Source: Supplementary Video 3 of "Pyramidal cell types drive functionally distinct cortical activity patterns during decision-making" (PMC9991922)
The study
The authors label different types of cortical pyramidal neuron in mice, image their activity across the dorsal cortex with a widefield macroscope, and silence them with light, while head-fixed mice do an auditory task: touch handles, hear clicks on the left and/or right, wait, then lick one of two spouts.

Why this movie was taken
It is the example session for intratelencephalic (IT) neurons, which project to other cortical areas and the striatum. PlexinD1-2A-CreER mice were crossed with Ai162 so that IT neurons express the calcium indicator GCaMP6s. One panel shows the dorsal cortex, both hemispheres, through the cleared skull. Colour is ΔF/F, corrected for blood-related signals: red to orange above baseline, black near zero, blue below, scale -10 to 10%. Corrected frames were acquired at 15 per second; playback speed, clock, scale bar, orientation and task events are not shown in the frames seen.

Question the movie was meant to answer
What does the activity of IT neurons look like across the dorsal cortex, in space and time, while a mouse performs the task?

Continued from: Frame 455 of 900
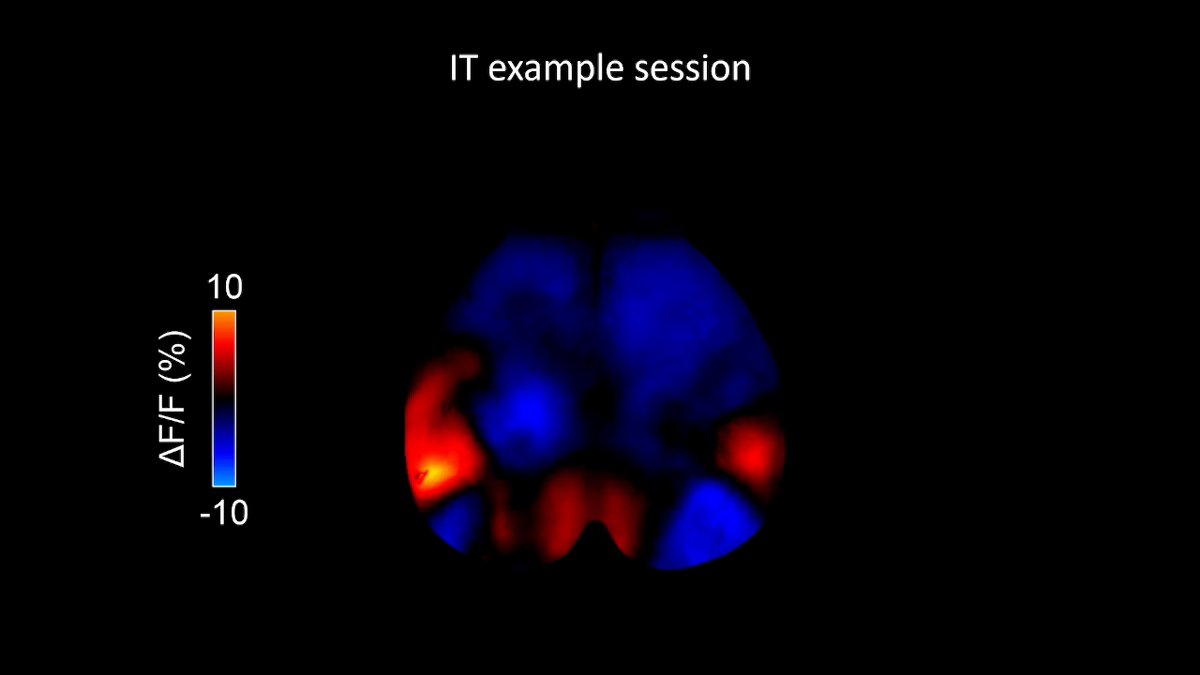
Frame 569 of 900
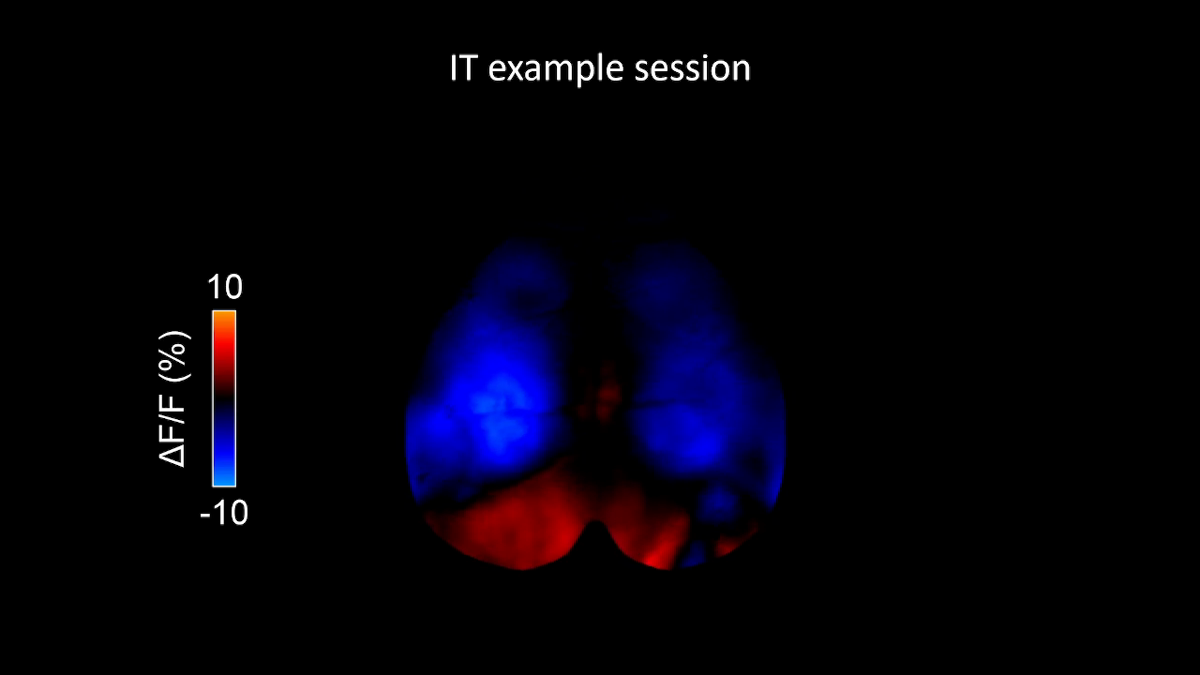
The IT population passes through a brief, broad parietal-somatosensory activation, then settles into something like its opening front-back split. By frame 474, posterior somatosensory, parietal, retrosplenial and medial visual cortex are above baseline in both hemispheres, including the former trough, as in a shared arousal, movement or touch input. This contracts over the next several tens of frames. By frame 512 lateral, sensorimotor and frontal cortex lie below baseline. The lateral patches fade smoothly to baseline between about frames 460 and 500, with no abrupt switch of the whole cortex, so this is a continuous decline rather than a jump to another trial; clicks ending would fit it, as would falling arousal.

Medial visual cortex joins with the parietal activation but does not leave with it. In one hemisphere it stays at 6 to 7% from about frame 475 to 541, while the other side climbs more slowly to about 4% near 531, so visual IT cells have a drive that outlasts the shared one. Visual activity then weakens, patchily falling below baseline in the less active hemisphere. The somatosensory-parietal trough deepens in the other, where visual activity is broader. Earlier the stronger visual response lay opposite the trough, so the two are not in a fixed relationship across hemispheres.

Retrosplenial cortex again comes and goes while visual cortex stays active, supporting separate regulation. The small midline spot follows vessel edges and may be vascular.

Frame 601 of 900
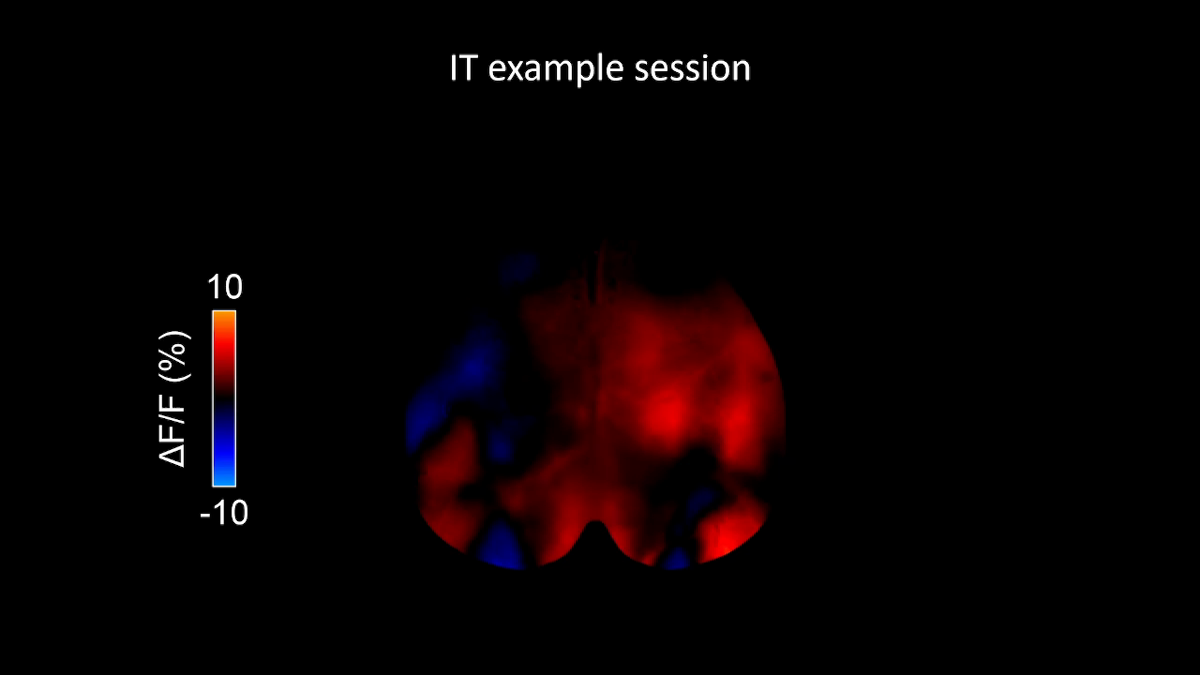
The IT population switches from a weakening posterior state to a broad, lopsided surge, probably because a shared touch, movement or arousal input arrives. First, visual and retrosplenial activity collapses between frames 574 and 580, leaving posterolateral visual patches. The lateral, probably auditory-temporal, patches move toward baseline by frame 585, and one just exceeds it by about 590, in a strip that also runs forward into lateral somatosensory cortex. This modest lead over the surge would fit a sound preceding movement, or early face or whisker input, but is too small to establish either.

Between frames 590 and 596, retrosplenial cortex rises in both hemispheres, with motor and somatosensory cortex in the hemisphere opposite the trough. By 601 activity is strongest there in trunk-limb or parietal cortex, which has gained about 8% in 12 frames, and in lateral somatosensory cortex. The trough also lifts by several percent, to near baseline in places, so part of the asymmetry may reflect unequal starting levels rather than one-sided input. Medial visual pockets stay below baseline beside active posterolateral cortex, suggesting differential regulation among visual areas. The most anterior cortex only nears baseline, so licking is not clearly indicated.

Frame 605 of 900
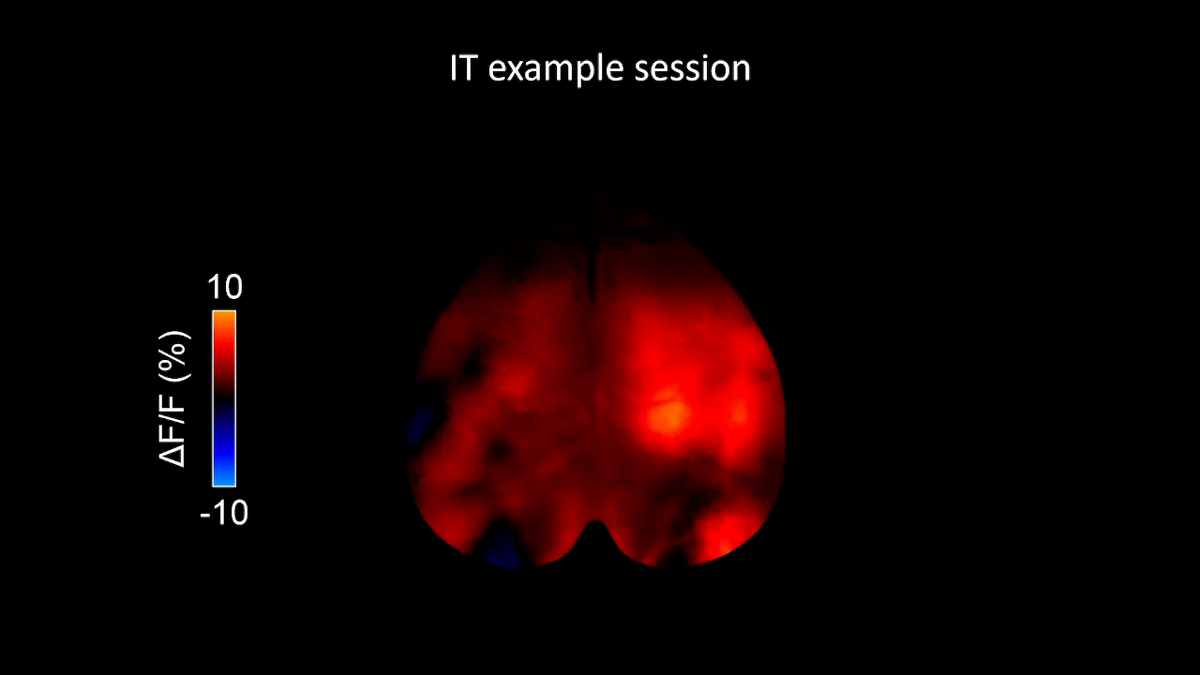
The IT population's surge is still building and becomes bilateral. In the leading hemisphere, probable trunk-limb or parietal cortex climbs from about 6 to 9%, near the scale top, and lateral somatosensory cortex strengthens with it. Much of the former trough opposite now rises above baseline, with a small medial focus somewhat anterior to the leading core's mirror position, perhaps another part of the limb representation.

Both hemispheres gain several percent in places, which supports a shared movement, touch or arousal drive added to unequal starting levels, though callosal IT axons could help spread it. Retrosplenial cortex does not grow with the surge and holds at about 2 to 3.5%, so the drive now favours sensorimotor areas. Medial visual pockets also lift, so their earlier low level was partly a starting offset. Frontal cortex rises modestly, probably including motor areas, but the most anterior cortex stays near baseline, so licking remains unproven. Faint vessel lines across the core allow a small motion contribution.

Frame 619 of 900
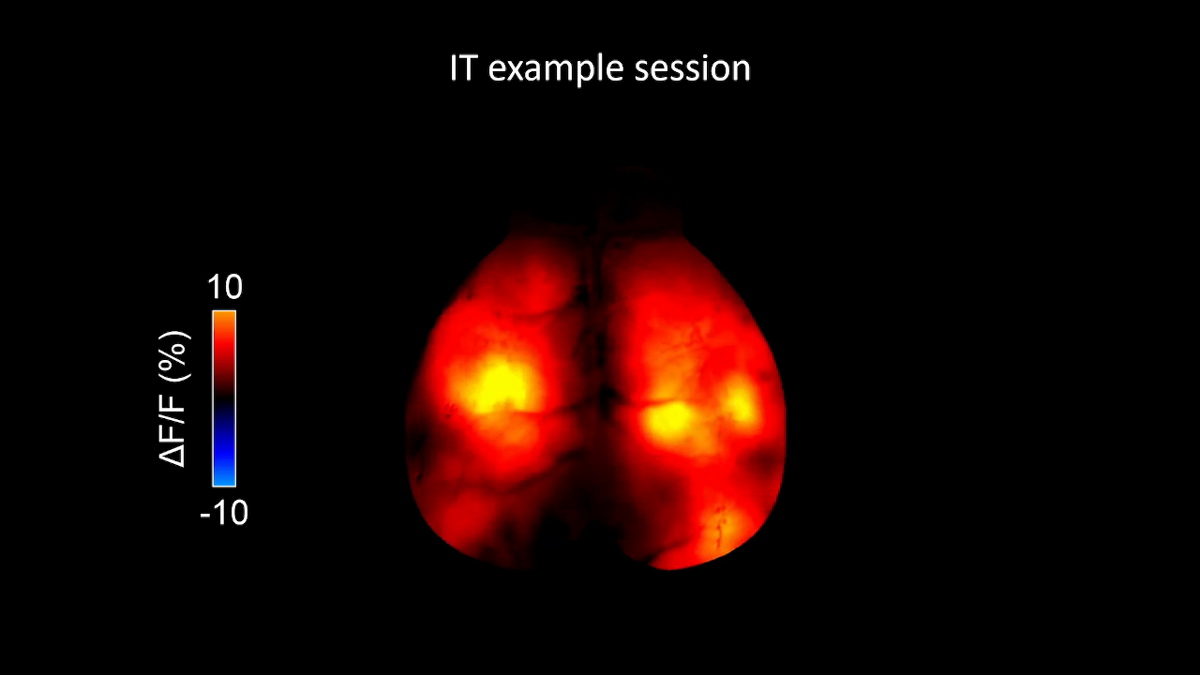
The IT surge reaches the former trough in full, and each hemisphere now has a different sensorimotor hot spot. In the trough hemisphere, the small medial focus climbs about 1% per frame from frame 605 to 613, a gain of more than 8%, and by frame 619 exceeds the scale top over a slightly wider area than the leading hemisphere's cores, whose bright area has nearly stopped growing. Its gain exceeds the leading core's visible rise of about 4%, which a similar drive added to unequal starting levels would not predict, although both cores reach the display ceiling and their true peaks are hidden.

The new core lies anterior and lateral to the leading core's mirror position, with only a weaker patch behind it, and lacks the opposite side's lateral focus. This suggests different body parts, perhaps forelimb on one side and hindlimb-trunk plus whisker or face on the other, as in asymmetric movement or handle contact. In a similar task, forelimb somatosensory cortex is engaged in both hemispheres when the handle is grabbed (PMC7179949). Callosal IT axons may contribute, but would not easily explain the mismatch.

Frontal, probably motor, cortex joins moderately while retrosplenial cortex fades toward baseline, though sharper midline and branching vessels allow some blood or motion contribution.

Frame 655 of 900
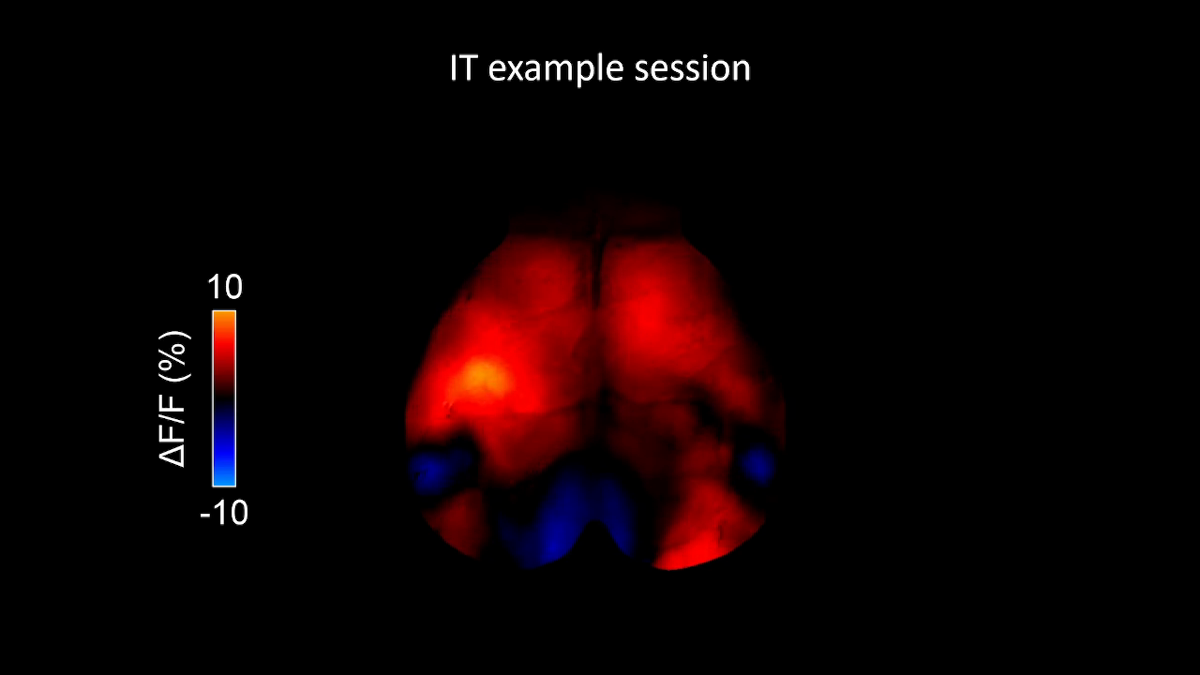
The IT surge winds down at different times in the two hemispheres. In the leading hemisphere, both the trunk-limb and lateral somatosensory cores fade from frame 619, while the opposite, probable forelimb, core keeps widening to about frames 631 to 637 and weakens only afterwards. This lag supports partly separate drives, perhaps a movement or contact that continues on one body side. Broader frontal, probably motor, activity outlasts the leading cores, which suggests that motor drive persists as sensory drive falls, although slow GCaMP6s decay lengthens every tail.

Retrosplenial and adjoining medial visual cortex sink smoothly below baseline from frame 625, followed by the lateral, probably auditory-temporal, patches in both hemispheres. Vessel lines soften meanwhile, so the retrosplenial decline now looks less like motion artefact, though slow blood signal remains possible. In other work, movement can suppress auditory cortex, which would fit here, but absent clicks would too. Posterolateral visual cortex stays active, especially in the leading hemisphere, so posterior IT cells are not uniformly turned down.

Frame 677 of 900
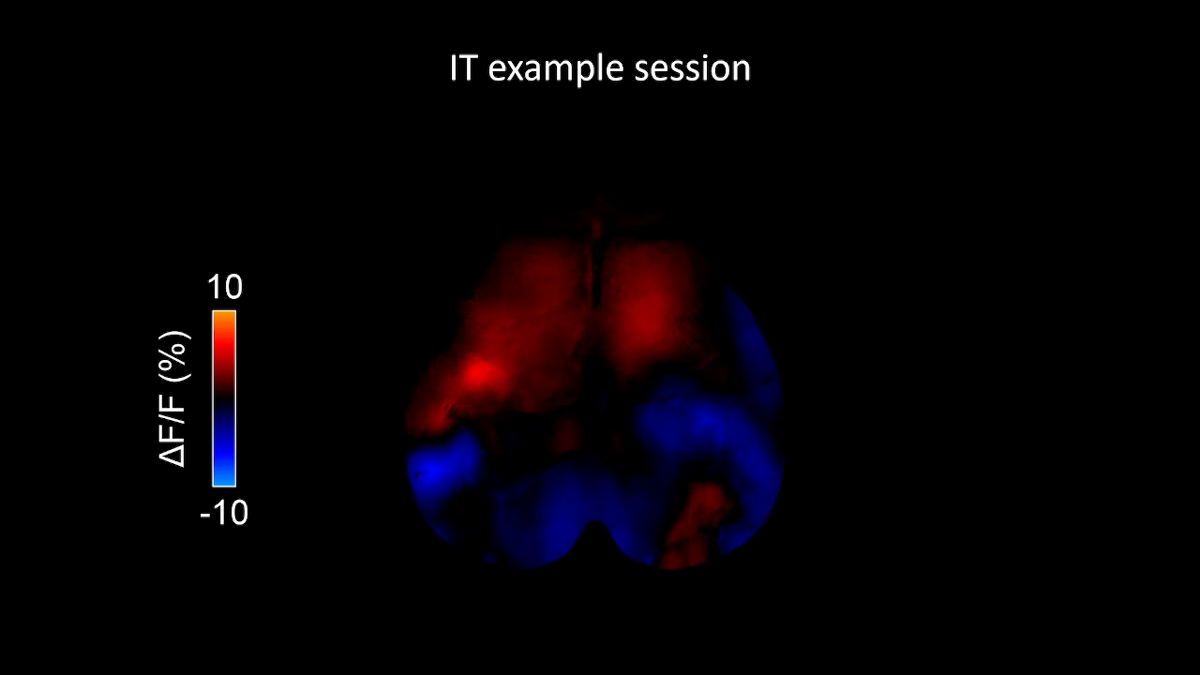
The IT surge gives way to a lopsided post-surge state, with activity withdrawing to frontal motor cortex and one shrinking sensorimotor core. The probable forelimb core dims steadily and narrows but remains the strongest site. The frontal, probably motor, patch in the leading hemisphere also persists as it weakens. These remnants could reflect a movement or contact that is ending, stretched by slow GCaMP6s decay.

In the leading hemisphere, parietal and posterior somatosensory cortex cross below baseline from about frame 662, joining the lateral auditory-temporal patch in an arc by frame 670, and the lateral somatosensory margin follows. Decay alone should stop near the prior level, so IT firing there has probably fallen below its reference, although slow blood signal could contribute. The somatosensory-parietal trough now lies opposite its pre-surge side, arguing against a fixed hemispheric offset.

Posterolateral visual activity, spared at frame 655, is lost in the forelimb-core hemisphere but only shrinks in the leading one, where a small patch stays 2 to 3% above baseline beside the new trough. The lateral patch in the forelimb-core hemisphere deepens while retrosplenial cortex stays low.

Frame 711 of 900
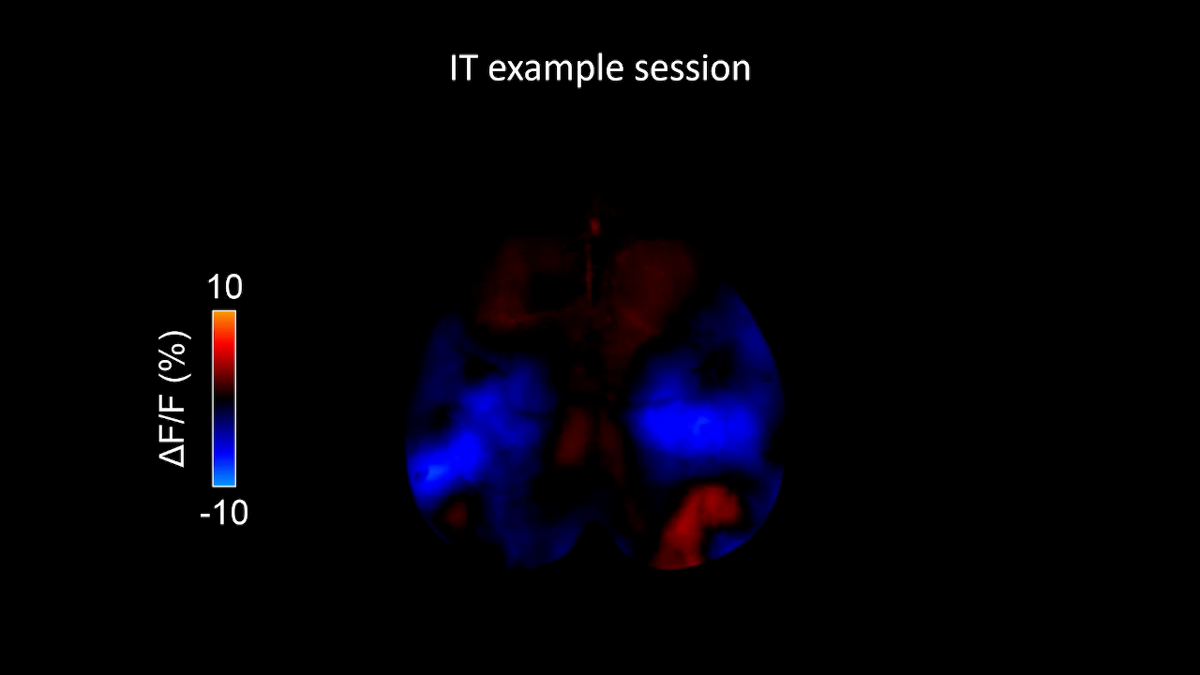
The IT population loses the last of its sensorimotor surge and moves into a bilateral somatosensory-parietal low, consistent with limb movement or contact ending on both sides. The probable forelimb core shrinks to a small remnant by frame 700 and is gone by 705, with surrounding cortex below baseline. Because this trough forms beside the fading core and the opposite one keeps deepening, slow GCaMP6s decay alone is insufficient; reduced firing is likely, although slow blood signal could add to it. Frontal, probably motor, cortex fades more gradually and remains weakly active, so its drive or calcium tail outlasts the somatosensory response.

A narrow strip beside the midline, probably the anterior end of retrosplenial cortex or adjoining medial parietal cortex, flickers faintly on one side around frames 688 to 694, lapses at 700, then reaches 1 to 1.5% in both hemispheres by 711. The main posterior retrosplenial territory stays at or below baseline, so retrosplenial IT cells as a whole are not re-engaged, and a signal this small beside the sinus could be partly vascular. Posterolateral visual activity in the leading hemisphere persists and strengthens from about 3 to 4%, joined by a small opposite patch. This partly restores the opening pattern, perhaps quiet waiting.

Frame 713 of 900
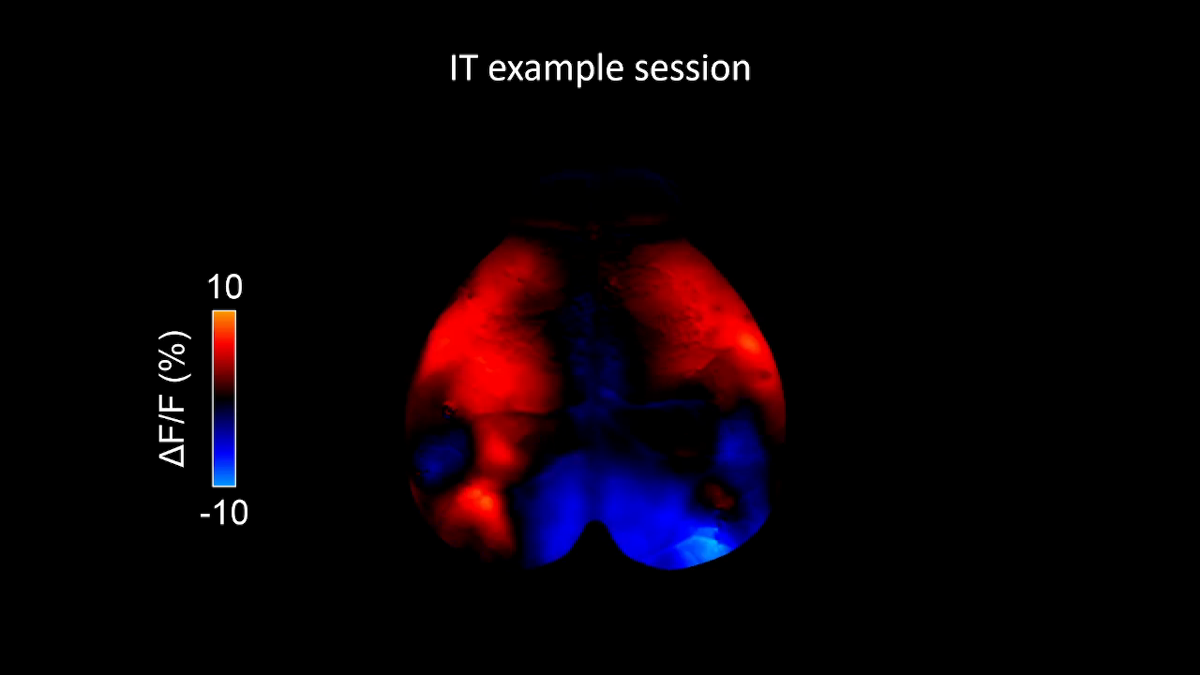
The IT population appears in an entirely different, sensorimotor-active state, probably because the movie has jumped to another time or trial, as at frame 336. Between frames 711 and 712, posterolateral visual cortex in one hemisphere goes from well above baseline to near the scale bottom, too fast for GCaMP6s decay, and nothing obvious changes by frame 713. How the earlier low ended is therefore not shown.

In the new state, frontal motor and somatosensory cortex are active in both hemispheres, consistent with movement, touch or licking, though no task marker separates these. The lateral hot spot in one hemisphere may be face or mouth cortex. In the other, activity continues through parietal into posterolateral visual cortex, so posterior recruitment is strongly one-sided. Retrosplenial and medial visual cortex lie below baseline on both sides, again separable from sensorimotor drive. The sharp vessel texture and low midline leave room for motion or venous-blood effects, especially along the sinus.

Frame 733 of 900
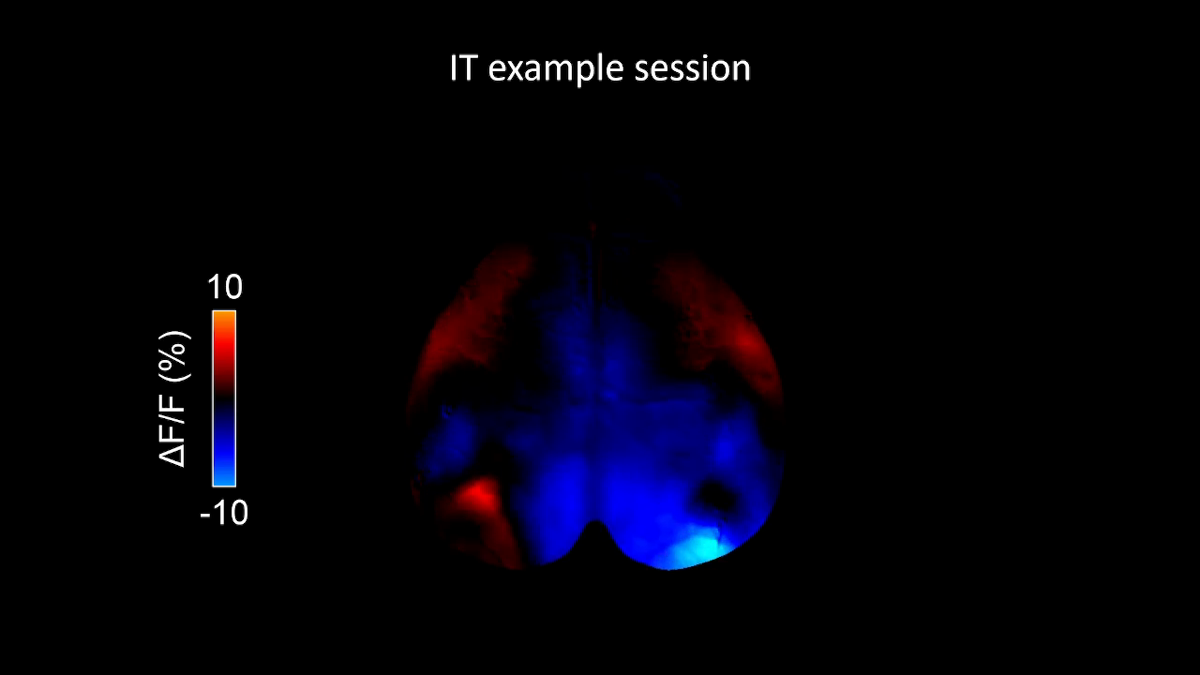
The IT population lets its broad sensorimotor activation subside, leaving a narrower, more symmetric lateral response. Probable trunk-limb and parietal cortex in the more active hemisphere drops from well above baseline to near or slightly below it, while a lateral band from frontal into somatosensory cortex, probably mouth, face or whisker territory, fades but persists on both sides. This could mean that limb or postural drive ends before orofacial drive, as licking or whisking might produce, though unequal starting levels and slow GCaMP6s decay also favour a lateral remnant.

The medial low changes character. Its vessel texture softens, and by frames 730 to 733 a smoother, paired decrease flanks the midline through probable medial motor and limb cortex. Reduced IT firing therefore becomes more plausible there than at frame 713, although slow blood signal remains possible. Retrosplenial and medial visual cortex lighten slightly to about frame 726, then deepen again.

Posterolateral visual cortex stays active in one hemisphere, shrinking only late, while its opposite posterior margin remains at the scale bottom. This imbalance outlasts the trunk-limb and parietal activity but not the lateral bands, so visual drive is separable from the medial part of the response, while its relation to the lateral part is open.

